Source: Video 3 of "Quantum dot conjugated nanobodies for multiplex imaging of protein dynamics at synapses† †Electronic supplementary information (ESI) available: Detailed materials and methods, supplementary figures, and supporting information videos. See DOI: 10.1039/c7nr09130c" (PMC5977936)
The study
The authors attach quantum dots (QDs, bright photostable nanocrystals) to small anti-GFP or anti-RFP nanobodies, and use them to track single tagged membrane proteins in cultured cells, cultured rat neurons and rat brain slices.

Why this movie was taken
It belongs to the brain slice part. Organotypic slices from postnatal day 7-10 rats were cultured for 7 days, transfected by gene gun with the GABA-A receptor α2 subunit carrying an extracellular SEP tag (a GFP variant), and cultured for 7 more days. Live slices were then labelled with anti-GFP nanobody on 605 nm QDs and imaged by widefield microscopy (60x) at 35-37 °C. Green is most likely α2-SEP in a transfected neuron, whose bright clusters the authors use to mark inhibitory synapses; red is most likely the QDs. The colours are not stated for this movie. Single panel, 200 frames; frame interval and scale are not given.

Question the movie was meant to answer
Where are the QDs relative to the transfected neuron and its bright clusters, and how do they move, if at all?

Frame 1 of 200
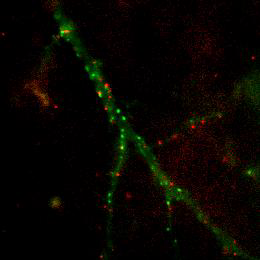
The dendrite belongs to a neuron that is probably expressing SEP-tagged α2, a subunit of the pentameric GABA-A receptors that open chloride channels when inhibitory terminals release GABA. In other work, these receptors diffuse within the dendritic membrane and pause at inhibitory synapses, where the scaffold protein gephyrin binds α2, so each synapse keeps a receptor cluster whose members exchange. SEP dims in acidic vesicles, so its signal favours surface receptors, although neutral compartments such as the ER can contribute. The nanobody should reach only the extracellular tag, so each QD can report the path of one receptor, or a few, inside tissue where diffusion and probe access may be restricted.

At the start, the dendrite forks into two main branches, with a thinner twig farther along. α2-SEP lines the shafts diffusely and gathers into bright puncta, probably inhibitory synapses. QDs sit sparsely along the same membrane: a few overlap puncta, as on the thinner main branch just past the fork, but many lie beside them, consistent with extrasynaptic receptors. Others follow a faint neighbouring process or lie away from any visible dendrite, perhaps on out-of-focus neurites or stuck nonspecifically in the tissue. One frame cannot show which QDs are mobile or anchored.

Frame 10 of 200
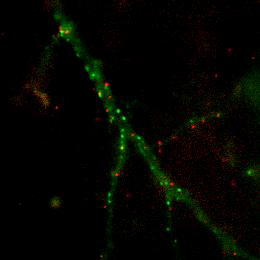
Most α2 receptors carrying a QD stay close to where they started, as expected if scaffold binding, membrane obstacles or the surrounding tissue confine them. The QDs at the twig's base and partway down the thinner branch keep nearly the same positions. One on the shaft edge just above the fork holds through frame 8, then starts to step toward the fork in frames 9-10, by more than the jitter of its steady neighbours, so slow lateral diffusion is likely. Several of the steady QDs lie beside α2-SEP puncta rather than on them, so a confined receptor need not be at a synapse.

A QD appears at the start of the thicker branch by frame 4 and remains there, near but not on a punctum. No path leads to it, so it may have blinked on, come into focus or arrived by a fast jump. Late on, a second spot appears next to the QD at the near end of the neighbouring process, with the same ambiguity. The α2-SEP image neither bleaches nor fluctuates while the QDs flicker, so it is almost certainly one still laid under the QD movie: it marks where probable synapses are, but cannot show whether they are stable.

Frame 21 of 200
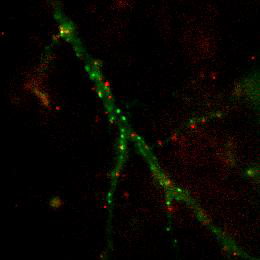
One α2 receptor carrying a QD probably edges toward an inhibitory synapse. The QD at the twig's base holds still through frame 14, then shifts in small steps toward the neighbouring α2-SEP puncta, until by frame 21 its signal, now dimmer, largely overlaps them. Nearby QDs do not shift with it, so tissue drift is unlikely. This fits slow lateral diffusion in the membrane toward a gephyrin scaffold, but capture would require it to stay there, and uneven fading of two close QDs could mimic the shift.

The QD on the shaft edge just above the fork completes its move: by frame 13 it has advanced toward the fork by roughly half the width of the branch, then stays at the new place, dimmer. A receptor hopping between two stretches of membrane where it is held would do this.

Beside the upper twig, QD signal comes and goes, and a spot just past its bright punctum strengthens late. This could be a mobile receptor, a focus change or blinking. Most other QDs remain confined, including those at the start of the thicker branch and partway down the thinner one. The second spot by the neighbouring process is gone by frame 12, so it was not stably bound, or it blinked off.

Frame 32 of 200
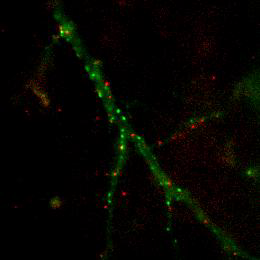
The neighbouring process now shows two QD-labelled receptors behaving differently near its proximal end. The compact spot of frame 21 splits: one QD stays on the faint neurite, while a second, blurred one leaves it, lies clearly to one side by frame 26, and is back on the neurite by frame 30, just distal to the first. Because the excursion leaves the visible neurite, it may be a receptor on an unseen side branch or spine, or a loosely tethered QD, rather than one diffusing along the shaft. Its blur probably reflects movement during an exposure or height above focus. The QDs on either side hold position, so anchored and mobile ones share this neurite.

On the upper main shaft, a QD that had lain just off the membrane closes on a bright α2-SEP punctum over frames 23-28 and touches its edge. Another QD already sits on that edge and blinks off at frame 24, so the site carries at least two.

At the twig's base, the QD stays over the α2-SEP puncta through frame 30, then sits slightly to their edge at frame 32. Lasting synaptic capture therefore remains unproven.

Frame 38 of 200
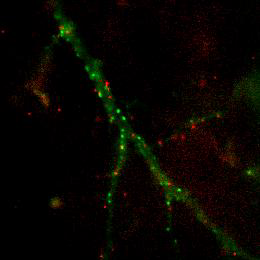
The mobile QD on the neighbouring process pauses on the neurite. It adjoins the steady QD through frame 34, and from frame 35 to 38 it is a compact, bright spot slightly farther along while the steady one stays fainter in its place. Both are visible together, so they are two labelled receptors, and the pause shows that the wanderer can be held for several frames. No α2-SEP punctum marks its position, so this pause need not be synaptic; membrane obstacles or extrasynaptic anchors could cause it.

On the upper main shaft, the QD that closed on the bright punctum stays against its edge through frame 37 and backs off at frame 38. A receptor meeting the border of a scaffold without binding would look like this, and so would one on a spine or tether next to the synapse.

At the twig's base, the QD remains at the edge of the α2-SEP puncta, favouring local confinement over demonstrated synaptic capture. The QD farther down the thicker branch fades without a traceable path.

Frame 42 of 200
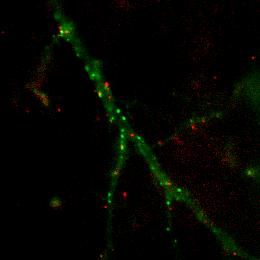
The mobile QD on the neighbouring process moves again while its steady neighbour keeps its place. It holds through frame 39, steps back toward the proximal end by frame 40, and by frames 41-42 is smeared over and beside the steady QD, while the QDs on either side stay put. At frame 40 it forms one compact spot between its two earlier positions, which two fixed, blinking QDs would not readily produce. Reversal of direction fits diffusion, possibly within a confined stretch or on a tether, and the smear probably reflects movement during exposure or loss of focus.

At the twig's base, the QD disappears or nearly so in frames 39-41 and returns at essentially the same place at the edge of the α2-SEP puncta. This suggests one blinking QD on a locally confined receptor, still without proof of synaptic binding. The QD at the start of the thicker branch brightens but hardly moves. On the upper main shaft, the QD near the bright punctum sits slightly off its edge at frames 40-41, so its contact was not capture.

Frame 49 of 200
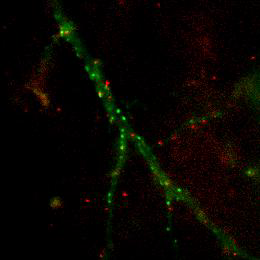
The wanderer on the neighbouring process leaves the neurite again, while the receptor beneath it stays. Their signals merge into one compact spot at frame 44; from frame 45 a broad blur lies off to one side of the process and only the steady QD remains on it, flickering in place through frame 49. Leaving the visible membrane by the same side as before fits a QD on an unseen side branch or a loose tether, and the blur suggests it also moves in depth. The QD at the process's near end brightens and dims without moving, so its changes are probably blinking or focus rather than receptor movement.

At the twig's base, QD signal remains beside the α2-SEP puncta through frame 44, then weakens and mostly overlaps them by frame 49. This still favours local wandering around possible synapses, not proven capture. On the upper main shaft, QD signal touches the bright punctum again at frames 43-45.

A QD also becomes distinct by frame 48 off the thinner branch, with no visible dendrite beneath it. It may be unbound in the tissue, on an unseen neurite or newly in focus.

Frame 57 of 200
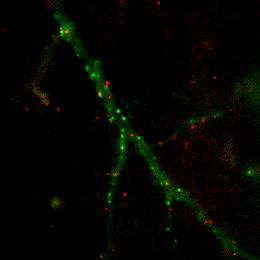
The wandering QD stays off the neighbouring process: its blurred signal hovers at one side through frames 51-57, shifting from frame to frame, while the receptor on the neurite itself keeps its place, weak and briefly streaked at frame 50. The contrast suggests that the membrane-bound receptor is held locally, by obstacles or transient binding with no α2-SEP punctum there, and that the other moves within a pocket of tissue or on an out-of-focus neurite. Farther out on this process, a QD brightens by frame 52 and then fades without moving, so blinking or focus is more likely than a receptor arriving.

The QD at the start of the thicker branch vanishes at frame 54 and is back in the same spot by frame 56, which supports blinking on a confined receptor. At the twig's base, the QD dims at frame 50 but then overlaps the α2-SEP puncta through frame 57. This longer stay is compatible with synaptic retention, though widefield overlap cannot prove binding.

One isolated QD off the thinner branch loses its sharp spot by frame 50, with a faint blur nearby at frame 51, so it probably moved in depth; another stays put.

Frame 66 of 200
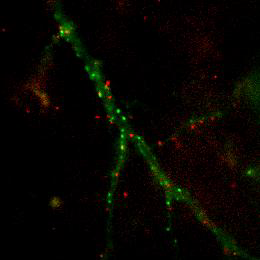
The QD-labelled receptor at the twig's base still looks locally confined but not held in a synapse. Its signal shifts from over the α2-SEP puncta at frame 57 to their edge by frames 59-60 and stays beside them through frame 66. A receptor leaving and re-entering the border of a scaffold would look like this, as would wandering in nearby membrane, so the retention I considered last time is weaker.

The steady receptor on the neighbouring process remains in its place, brightening from frame 63 without advancing. The blurred QD beside it lingers through frame 61, shifts toward the process by frame 63, partly returns by frame 65, and lies closer again at frame 66. That suggests undirected motion, perhaps in extracellular space or on an out-of-focus neurite, though separate blinking QDs remain possible.

The isolated QD off the thinner branch dims at frame 59 and recovers in place, fitting blinking on a particle held in the tissue.

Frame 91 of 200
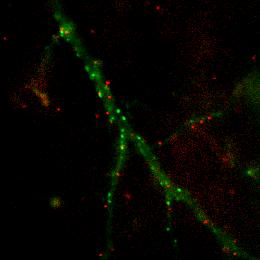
The neighbouring process keeps its steady receptor, while the wanderer beside it comes and goes. The QD on the neurite stays in place throughout, streaked along the neurite at frame 79. The blur off to its side is lost by about frame 70 and reappears in the same area in frames 85-90, so a QD probably moved out of focus and back, though a new one could have come in. Farther out, the most distal of three QDs edges toward the proximal end by frame 91 while the other two hold; the shift is small but exceeds their jitter, so slow diffusion of one receptor is likely.

Beside the out-of-focus side branch of the upper main shaft, an isolated QD starts to travel: it keeps its place to about frame 72, then creeps toward the main shaft's level through frame 91. A second, farther from any dendrite, shifts steadily over the same frames. Neither lies on visible α2-SEP, so unseen neurites or spaces in the tissue may carry them.

At the twig's base, the QD wavers at the edge of the α2-SEP puncta, still confined but not captured. The isolated QD off the thinner branch blurs and shifts slightly from about frame 70, so it may be loosely held and moving in depth.

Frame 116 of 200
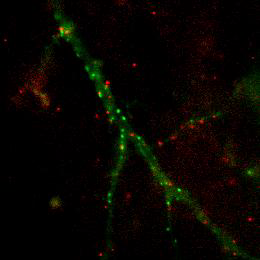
The longest journeys belong to isolated QDs away from the main dendrite. The one beside the out-of-focus side branch advances from about frame 93 and has gone more than a branch width by frame 111. Another, beside the upper main shaft, comes into focus near frame 95, pauses around frames 103-107, then advances quickly through frame 116, roughly toward the level of the fork. It travels about two branch widths while straying almost nothing sideways, which points to a thin unseen neurite or a narrow tissue channel guiding it rather than open space.

On the neighbouring process, the mobile QD lies beside the neurite at frames 95-100, is back on it by frames 103-107, then seems to move distally: signal appears beyond the steady QD at frames 110-112 and settles close to the paired QDs by frames 114-116. This is probably one receptor or tethered QD relocating, though another could have blinked on. The outermost QD also steps distally between frames 103 and 112, reversing its earlier drift, as diffusion would, while the pair beside it flickers but stays put.

At the twig's base, the QD fades near frame 108 and returns at the edge of the α2-SEP puncta, still confined without proven synaptic capture.

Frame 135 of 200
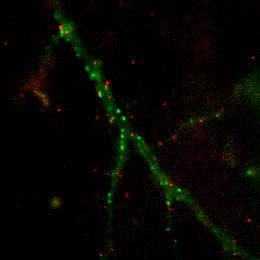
The isolated QD beside the upper main shaft, apparently the one I saw advance, now reverses along the same straight line. It holds through frame 122, lies well back by frame 125, then creeps forward again through frame 135. Reversal weakens one-way flow, and the narrow track weakens free wandering in open space; back-and-forth movement along a thin unseen neurite, or along a narrow tissue channel, fits both. The QD beside the out-of-focus side branch stays near the end of its advance.

On the neighbouring process, the outermost receptor shifts slightly farther out by frame 129 and stays there, consistent with slow diffusion between pauses. Of the paired QDs, one holds while the other dims and is lost for a few frames after frame 129, so blinking or focus fits better than departure. The mobile QD keeps to its new site just short of the pair; blurred signal lies off the neurite there at frames 119-122, so it, or another QD, is still loosely held. The steady receptor nearer the proximal end does not move.

At the twig's base, the QD brightens but keeps to the edge of the α2-SEP puncta: local confinement persists across many frames, without demonstrated synaptic binding.

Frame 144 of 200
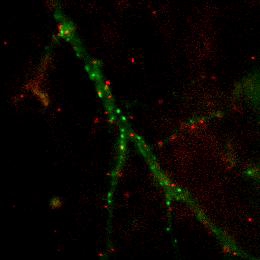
The QD-labelled receptor at the twig's base makes a small but consistent move along the thicker branch: over frames 137-144 it creeps distally, away from one group of α2-SEP puncta and toward the next bright punctum. Slow diffusion between possible synaptic sites would produce this. The step exceeds the jitter of steady QDs nearby and takes the receptor to the edge of the area it had wandered in since the start, which sets it apart from the earlier wavering.

On the thinner branch just past the fork, the QD that has sat over an α2-SEP punctum since frame 1 goes dark at frames 135-137 and recovers in the same place by about frame 141. Dark gaps with return to one spot fit a blinking QD on a receptor retained at a probable synapse, though exchange for another receptor cannot be excluded.

On the neighbouring process, the paired QD that dimmed after frame 129 is steadily visible again from frame 137, holding its place beside its neighbour. That supports blinking or focus on a confined receptor. The outermost QD is no longer distinct by frame 144, with no traceable departure.

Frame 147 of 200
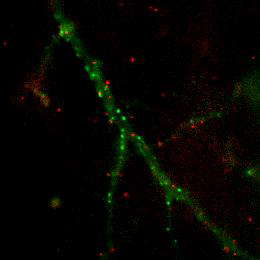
The receptor at the twig's base pauses but keeps the ground it gained. Its QD dims after frame 144 and stays at nearly the same place, short of the next α2-SEP punctum and outside the area it wandered in earlier. A brief halt between steps is what slow diffusion in a crowded membrane would show; three frames cannot tell whether anything holds it there.

On the thinner branch just past the fork, QD signal over the α2-SEP punctum flickers and goes dark at frame 147. Its place had been occupied after earlier dark gaps too, so blinking of a retained receptor is more likely than departure. Beside the large punctum on the upper main shaft, QD signal fades by frame 147 as signal strengthens a short way along the same cluster, so either a receptor stepped there or two QDs blink in turn.

On the neighbouring process, the paired QDs stay fixed. The signal nearer the proximal end sharpens at frame 145, then dims without advancing, as expected for local confinement with blinking or focus changes.

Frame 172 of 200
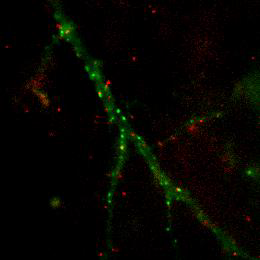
The QD-labelled receptor at the twig's base now reaches the border of the next α2-SEP punctum, the clearest approach to a probable inhibitory synapse so far. It edges distally in small steps through frame 164, closes most of the remaining gap over frames 165-169, and sits against the punctum's proximal edge by frames 170-172. The continuous run of small steps makes one receptor far more likely than neighbouring QDs blinking in turn. Lateral diffusion would bring a receptor here, and gephyrin could then hold α2, but this shows arrival, not capture.

On the thinner branch just past the fork, QD signal is back over the same α2-SEP punctum at frame 148 and stays, apart from a short gap at frames 164-165. Recurrence at one site favours a retained, blinking receptor, though exchange is possible.

On the neighbouring process, signal at the inner of the paired QDs spreads away from the neurite by frame 172 while its partner holds; the mobile QD, which had sat just short of the pair until about frame 160, may have moved there. The isolated QD beside the out-of-focus side branch travels most of the way back along its earlier path.

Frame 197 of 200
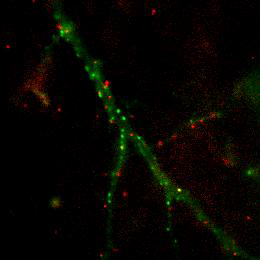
The QD-labelled receptor at the twig's base now stays around the probable inhibitory synapse it reached, the strongest hint of synaptic retention so far. It keeps to the proximal edge of the α2-SEP punctum, partly overlaps it around frames 178-179, slips back to the edge in frames 182-190, then overlaps it again from frame 193 to 197. Transient gephyrin binding could hold the receptor while letting it explore the border; a crowded membrane could do the same, and widefield overlap cannot show binding. A probe this large may also keep a labelled receptor out of the narrow cleft, leaving it at the rim.

On the shaft edge above the fork, the QD that stepped toward the fork early on is back at its starting place from about frame 174, as a reversible, confined diffusion would allow.

On the neighbouring process, a compact QD and a blur beside it are both visible at frame 176, and only the compact one remains by frame 180, so the spread at frame 172 was probably a second, out-of-focus QD while the inner receptor stayed confined. QD signal reappears farther out by frame 197 without a traceable path. Just past the twig's bright punctum, QD signal flickers at one place, suggesting a blinking, confined receptor.

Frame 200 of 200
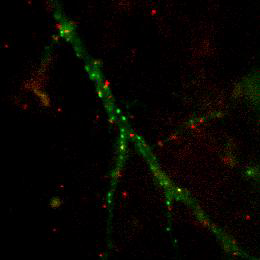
The QD-labelled receptor at the twig's base ends the movie at the synapse it had reached: its signal overlaps the α2-SEP punctum in all of the last four frames. Retention at a probable inhibitory synapse remains the best reading, though no frame can show gephyrin binding. QD signal also stays on the punctum of the thinner branch, so that site too may hold a labelled receptor.

On the neighbouring process, the paired QDs hold still, while the signal farther out is lost by frame 198 with no path away, more like blinking or defocus than departure. Nearer the proximal end, QD signal spreads slightly along the neurite by frame 200, again without net advance. The QD past the twig's bright punctum disappears at frame 198 and returns in place, supporting a blinking, confined receptor.

Over the whole movie, most QDs on the dendrite stay local, many of them outside puncta, so visible synaptic clusters alone probably do not explain the confinement. In cultured neurons gephyrin slows α2 receptors outside synapses as well as at them (PMC5780843), so small unseen scaffolds are possible, along with membrane obstacles, other anchors and tight tissue.

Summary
GABA-A receptors diffuse in the dendritic membrane and, in other work, gephyrin slows α2 receptors at inhibitory synapses and outside them (PMC5780843). Here α2-SEP lines a forked dendrite and forms bright puncta. That image is almost certainly one still under the QD movie, so it locates probable synapses but cannot show whether they are stable. Most QD-labelled receptors flicker but stay local, as at the start of the thicker branch from frame 4.

The clearest traveller on the dendrite is at the twig's base. It wavers beside puncta through frame 135, creeps distally in frames 137-144, pauses, advances to the next punctum's edge by about frames 169-172, slips back along that edge in frames 182-190, and overlaps the punctum in frames 193-200. A QD on the shaft edge above the fork steps toward the fork in frames 9-13 and is back from about frame 174. On the neighbouring process one receptor keeps its place throughout, while a mobile QD repeatedly leaves the neurite and returns, and signal moves close to the outer pair around frames 110-116. Away from visible dendrites, isolated QDs go farthest: one beside an out-of-focus side branch advances by frame 111 and later returns, and one beside the upper shaft runs back and forth along a straight line from frame 95.

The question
The movie answers this partly. QDs lie along the transfected dendrite and a faint neighbouring process, and some lie where no dendrite is visible (frames 1, 66, 144, 200). A minority overlap or touch bright puncta: one on the thinner branch and one on the upper shaft for nearly the whole movie, with short dark gaps, and the twig's-base receptor from about frame 170. Many sit beside puncta. Most stay local; a few make short, slow or reversing movements, and I saw no sustained long-range travel along the visible dendrite. The authors show the twig's-base QD close up in SI Video 4 as one track, described as confinement inside a synapse. Without frame interval or scale I cannot give diffusion rates. Blinking, focus changes and widefield overlap leave identity, synaptic binding and some movements unproven.

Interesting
Receptors seem confined outside α2-SEP puncta, as at the start of the thicker branch. Membrane obstacles, small extrasynaptic gephyrin assemblies, other anchors, tight tissue or nonspecific sticking could hold them. I am fairly sure of the confinement, not of its cause. Track QDs with a gephyrin marker and untransfected controls, and compare smaller probes.

The twig's-base receptor moves from one punctum's border to another and lingers, which could be exchange between neighbouring synapses. I am confident of the movement, because it advances in a continuous run of small steps, and unsure of capture; it spends most of its stay at the rim, and probe size may limit entry to the cleft (PMC10312064). Test with faster three-dimensional tracking and α2 mutants that cannot bind gephyrin, measuring dwell times.

The isolated QDs travel back and forth along narrow, nearly straight paths. They may follow thin unseen neurites that carry α2-SEP too weak to see, or narrow channels in the tissue, in which case they report the tissue rather than a receptor. I am fairly sure of the paths and unsure of what guides them. Image non-binding QDs in slices with labelled extracellular space and a bright membrane fill.

